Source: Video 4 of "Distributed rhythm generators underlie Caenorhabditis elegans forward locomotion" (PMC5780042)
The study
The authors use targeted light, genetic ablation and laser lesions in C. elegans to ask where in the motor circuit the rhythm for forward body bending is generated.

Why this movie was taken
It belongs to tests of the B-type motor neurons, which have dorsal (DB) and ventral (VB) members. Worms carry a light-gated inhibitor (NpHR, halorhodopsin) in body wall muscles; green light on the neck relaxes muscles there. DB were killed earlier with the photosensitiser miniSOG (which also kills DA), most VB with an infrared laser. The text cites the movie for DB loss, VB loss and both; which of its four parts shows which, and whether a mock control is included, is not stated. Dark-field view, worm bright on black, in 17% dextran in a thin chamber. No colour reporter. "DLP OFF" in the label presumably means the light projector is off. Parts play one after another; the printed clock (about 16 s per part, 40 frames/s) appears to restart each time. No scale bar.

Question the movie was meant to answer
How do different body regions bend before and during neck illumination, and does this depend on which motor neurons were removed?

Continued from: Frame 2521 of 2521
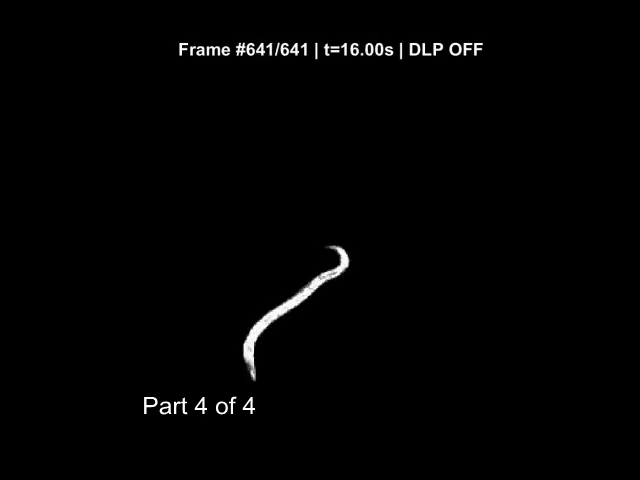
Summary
C. elegans crawls by alternating dorsal and ventral muscle contraction and passing each bend tailward. Normally, B neurons excite muscle, D neurons inhibit the opposite side, and neighbouring body regions stay coupled. Neck light is on from about 6 to 14 s in each part and probably relaxes neck muscle through NpHR, since the neck mostly straightens.

Part 1 is a mock control with no neurons ablated. Before light, waves at about 1.4 per second ran from head to tail. Under light the head slowed to about 0.45 per second. The rear body stayed quiet until about 8 s, then made uneven bends, roughly 1.5 to 2 per second, mixed with slow swings that followed the head. After light, whole-body waves returned at about 1.3 per second.

The Part 2 worm, with DA/DB killed and labelled rare, sent waves that faded toward the tail. Under light its rear mostly followed the head, but made two extra bends around 8.7 and 9.4 s while the head held one side. In Part 3, with the same ablation but labelled typical, the head beat while the rear never reversed. In Part 4, with DA, DB and VB targeted, bends died near the neck; one slow rear bend formed at about 11–14 s while the tail stayed hooked.

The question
Largely yes, for these animals. With B neurons intact (frames 401–571), the rear body bends more often than the head when the neck is relaxed. Without DA/DB, this was brief in the rare worm (frames 1031–1076) and absent in the typical one (frames 1596–1831). With VB also removed, no second rhythm appeared (frames 2226–2461), and a sampling of six postures per second showed no hidden fast cycling. Losing B neurons therefore goes with loss of the posterior rhythm. "Typical", "rare" and "all cases" come from the cards. Propagation was already weak before light in the ablated worms, so poor motor output and lost rhythm generation are hard to separate. Single animals, DA loss and possible laser damage prevent a firm assignment, and no VB-only animal shows VB's separate role. The clip total on the clock changes when light starts and ends, but times run on without a gap, so joined recordings are unlikely.

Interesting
1. Relaxing the neck slowed the head about threefold in Parts 1 and 3 and deepened its bends, while the control's rear ran at least as fast as the normal wave. An NpHR worm in another movie of this paper did the same: from about 1.2 per second, its head slowed to 0.4 and its rear rose to 1.8 after a delay of nearly two seconds. Normal crawling may be a compromise between coupled rhythms, with neck feedback helping the head to switch. Confidence is good for the rates, low for the cause. Graded neck light across many worms would test this.

2. The tail stayed curved one way under light in all three ablated worms, even with most VB targeted, whereas the control's tail reversed. Sustained AS, VA or surviving VB activity could hold it, as could a passive body set. I am confident of the bias, but not its cause. Marking the ventral side, imaging muscle calcium and silencing all muscle would separate these.

3. The Part 2 worm bent deeply to both sides after DA/DB ablation, so some dorsal bending survived. AS neurons, lifted DD inhibition or surviving DB could explain it. Confidence in any one source is low. Counting surviving neurons, then removing AS or blocking GABA release, would test them.

